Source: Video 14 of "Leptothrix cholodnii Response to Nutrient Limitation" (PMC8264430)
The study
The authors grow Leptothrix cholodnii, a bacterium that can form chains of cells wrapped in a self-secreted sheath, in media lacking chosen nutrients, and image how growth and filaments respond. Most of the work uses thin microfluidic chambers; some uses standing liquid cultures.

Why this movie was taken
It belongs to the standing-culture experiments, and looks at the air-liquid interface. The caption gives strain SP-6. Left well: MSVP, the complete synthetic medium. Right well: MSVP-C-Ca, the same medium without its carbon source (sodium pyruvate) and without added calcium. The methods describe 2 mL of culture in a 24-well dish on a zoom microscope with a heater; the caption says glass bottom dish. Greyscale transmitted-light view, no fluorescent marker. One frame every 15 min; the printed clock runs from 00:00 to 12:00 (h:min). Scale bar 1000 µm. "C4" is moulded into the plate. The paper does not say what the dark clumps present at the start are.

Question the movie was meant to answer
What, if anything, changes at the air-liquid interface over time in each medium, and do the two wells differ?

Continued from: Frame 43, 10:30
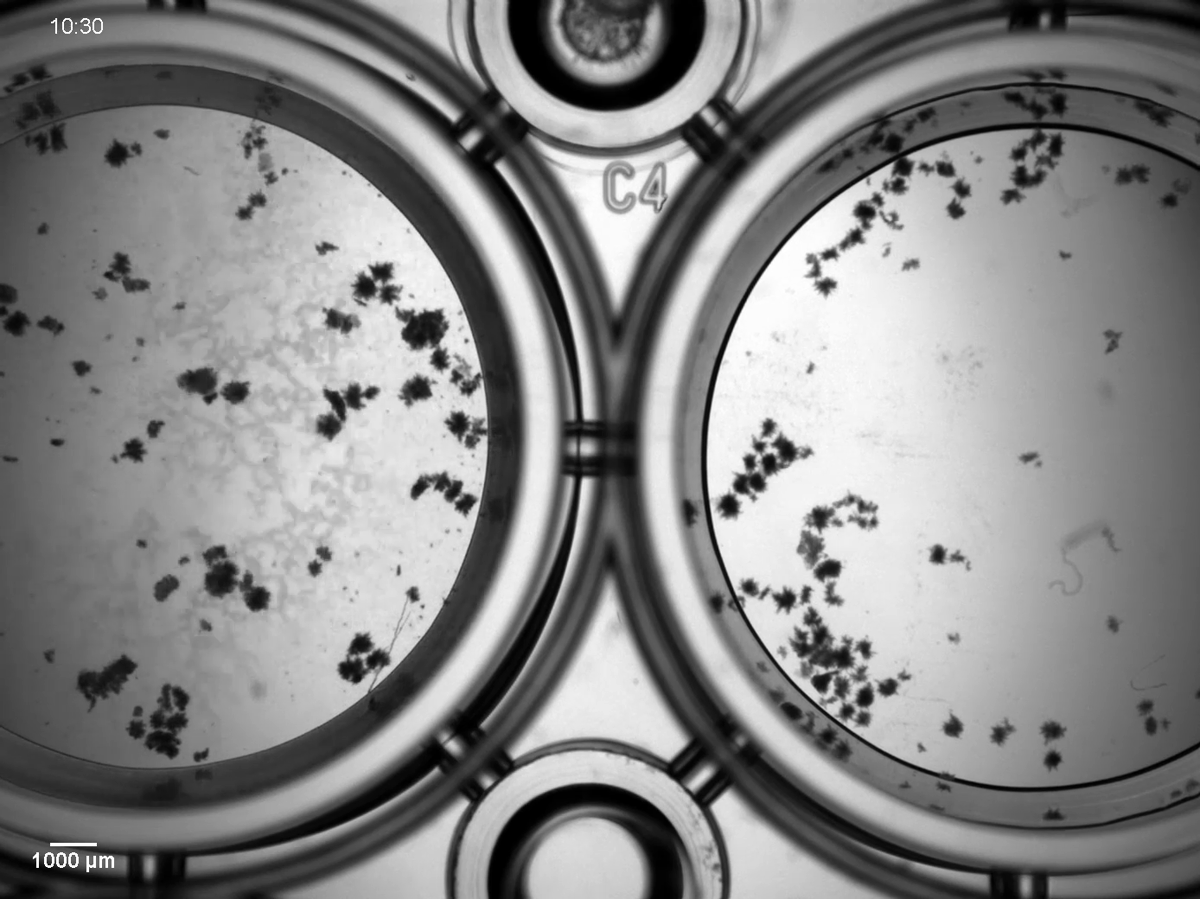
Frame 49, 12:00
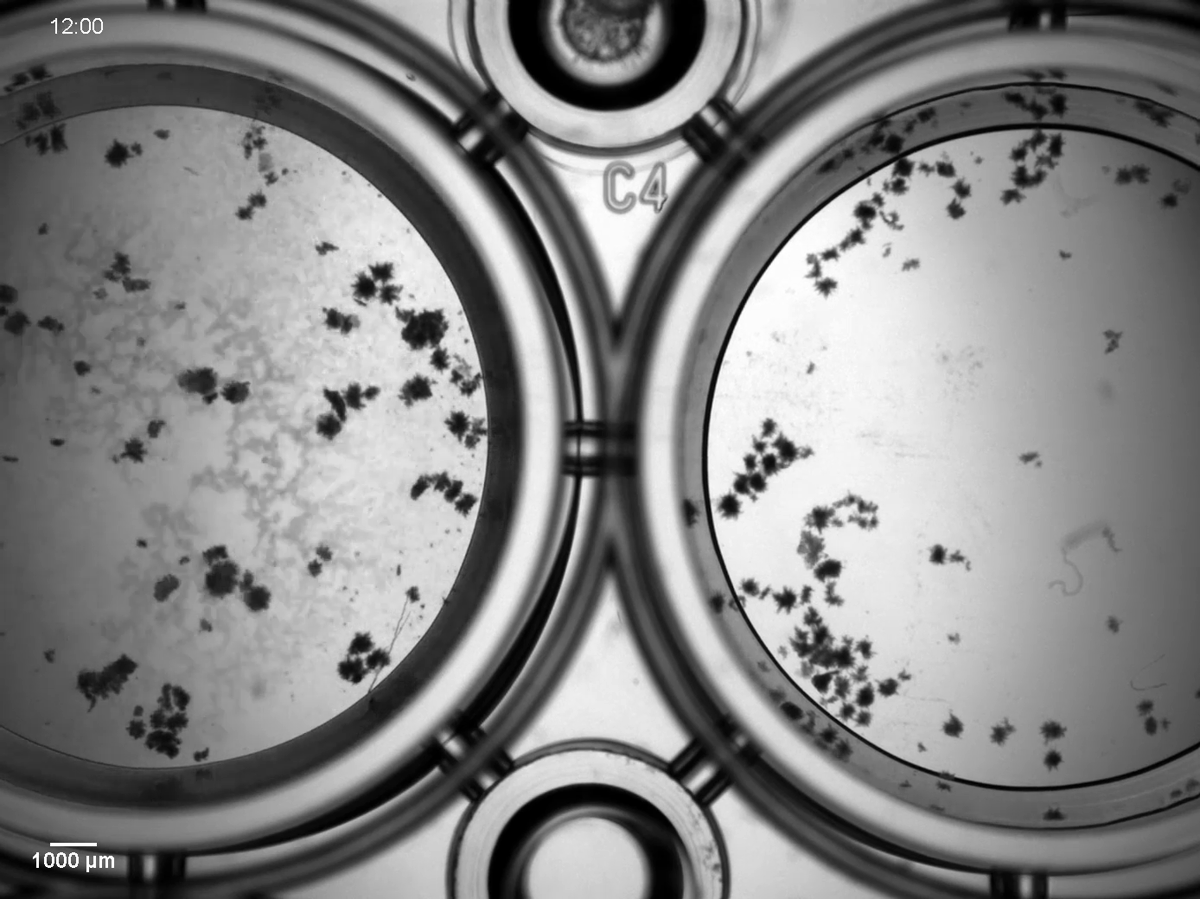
The population in complete medium is consolidating its web, which first shears and then turns almost as a rigid piece. Rotation peaks near 12° per 15 min at about 10:45 to 11:00, when the pattern is partly torn and rearranged. From about 11:15 the web holds its shape better over most of the well, and by 12:00 it has slowed to about 4° per 15 min. Fainter strands reach the far side, and texture fills nearly all the open liquid in view.

The strands grow darker without becoming much wider, so material is probably still packing into them. Holding shape while carried is what entangled, sticky sheathed chains would give; it weakens, without excluding, swimming-driven plumes. Slower turning could mean weaker flow or a stiffer web that drags on the wall.

Where strands pass over the dark clumps they veil them, making their cores paler. The web thus appears to lie at another level, between clumps and camera; if the microscope looks down, that fits a floating raft above settled clumps.

Open gaps make this at most an immature pellicle. The deprived population has formed no visible web and its clumps now block only about half the light they did at the start; the movie cannot say whether missing pyruvate, calcium or both is responsible.

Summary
*Leptothrix cholodnii* cells can form sheathed chains whose sticky fibrils let them entangle, and an aerobe in still liquid should do best near the air, where oxygen enters. In complete medium, extremely faint mottling appeared between the clumps from about 03:45 and was visible by eye by 06:00. It became broader patches by 07:30 and a branching web by 09:00. From about 08:00 the web turned slowly round the middle of the well, by nearly 50° between 09:00 and 10:30, which carried it 2–3 mm beyond the centre. It was sheared near 11:00, then turned almost as one piece while slowing, and by 12:00 had darker strands, still about 0.14 mm wide, with open gaps.

Pyruvate-fed growth probably supplied the material. The companion bottom-surface movie shows fed filaments lengthening without a lag, so the hours before the web are probably the time needed to reach a visible density. The population without pyruvate and added calcium formed no visible web in 12 h. The dense clumps also diverged: fed clumps blocked about 30% more light by 04:30, deprived ones about a quarter less by then and half as much by 12:00.

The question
The movie answers partly. The wells clearly differ: the population in complete medium builds a web, while the one lacking pyruvate and added calcium shows none. The 00:00 frame shows clear liquid in both; 06:00 shows mottling in one well only; 09:00 and 12:00 show the web and the contrast between wells.

Whether the web lies at the air-liquid interface is less certain. It wheels past fixed clumps and veils them where it crosses them, so it lies at another level and is probably floating, but this projection does not measure depth. With one well per medium, unequal starting clumps and two nutrients withheld, the movie cannot show reproducibility or separate carbon from calcium. Later film formation in the deprived well also remains possible.

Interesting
1. The web rotates as a connected body, speeding up to about 12° per 15 min and then slowing to 4°. I am sure of the rotation and unsure of its cause: uneven warming or evaporation may drive the flow, and a stiffening film may later resist it. Track beads at several depths, map temperature and oxygen, and compare non-motile or sheathless mutants if available.

2. The clumps thicken in complete medium and thin in the deprived one from the start. Most plate scratches keep their contrast, so I trust the direction, but a changing liquid surface could add to the size of the effect. They may be living tangles that grow when fed and shed material without calcium, or a precipitate that grows and dissolves. Stain for DNA, viability and sheath polysaccharide, test calcium-free and carbon-free media separately, and repeat with clump-free inoculum.

3. The rim of the complete-medium well darkens steadily from the first hours, losing about a quarter of its light by 04:30 and about two thirds by 12:00, hiding clumps there. The deprived well's rim changes by only about a tenth. Evaporation alone should affect both, so cells collecting at the meniscus or wall, or surface-active material changing its curvature, deserve more weight; slight inward shifts of nearby clump images still point to some optical change. Include a cell-free well, image from the side and stain the wall.

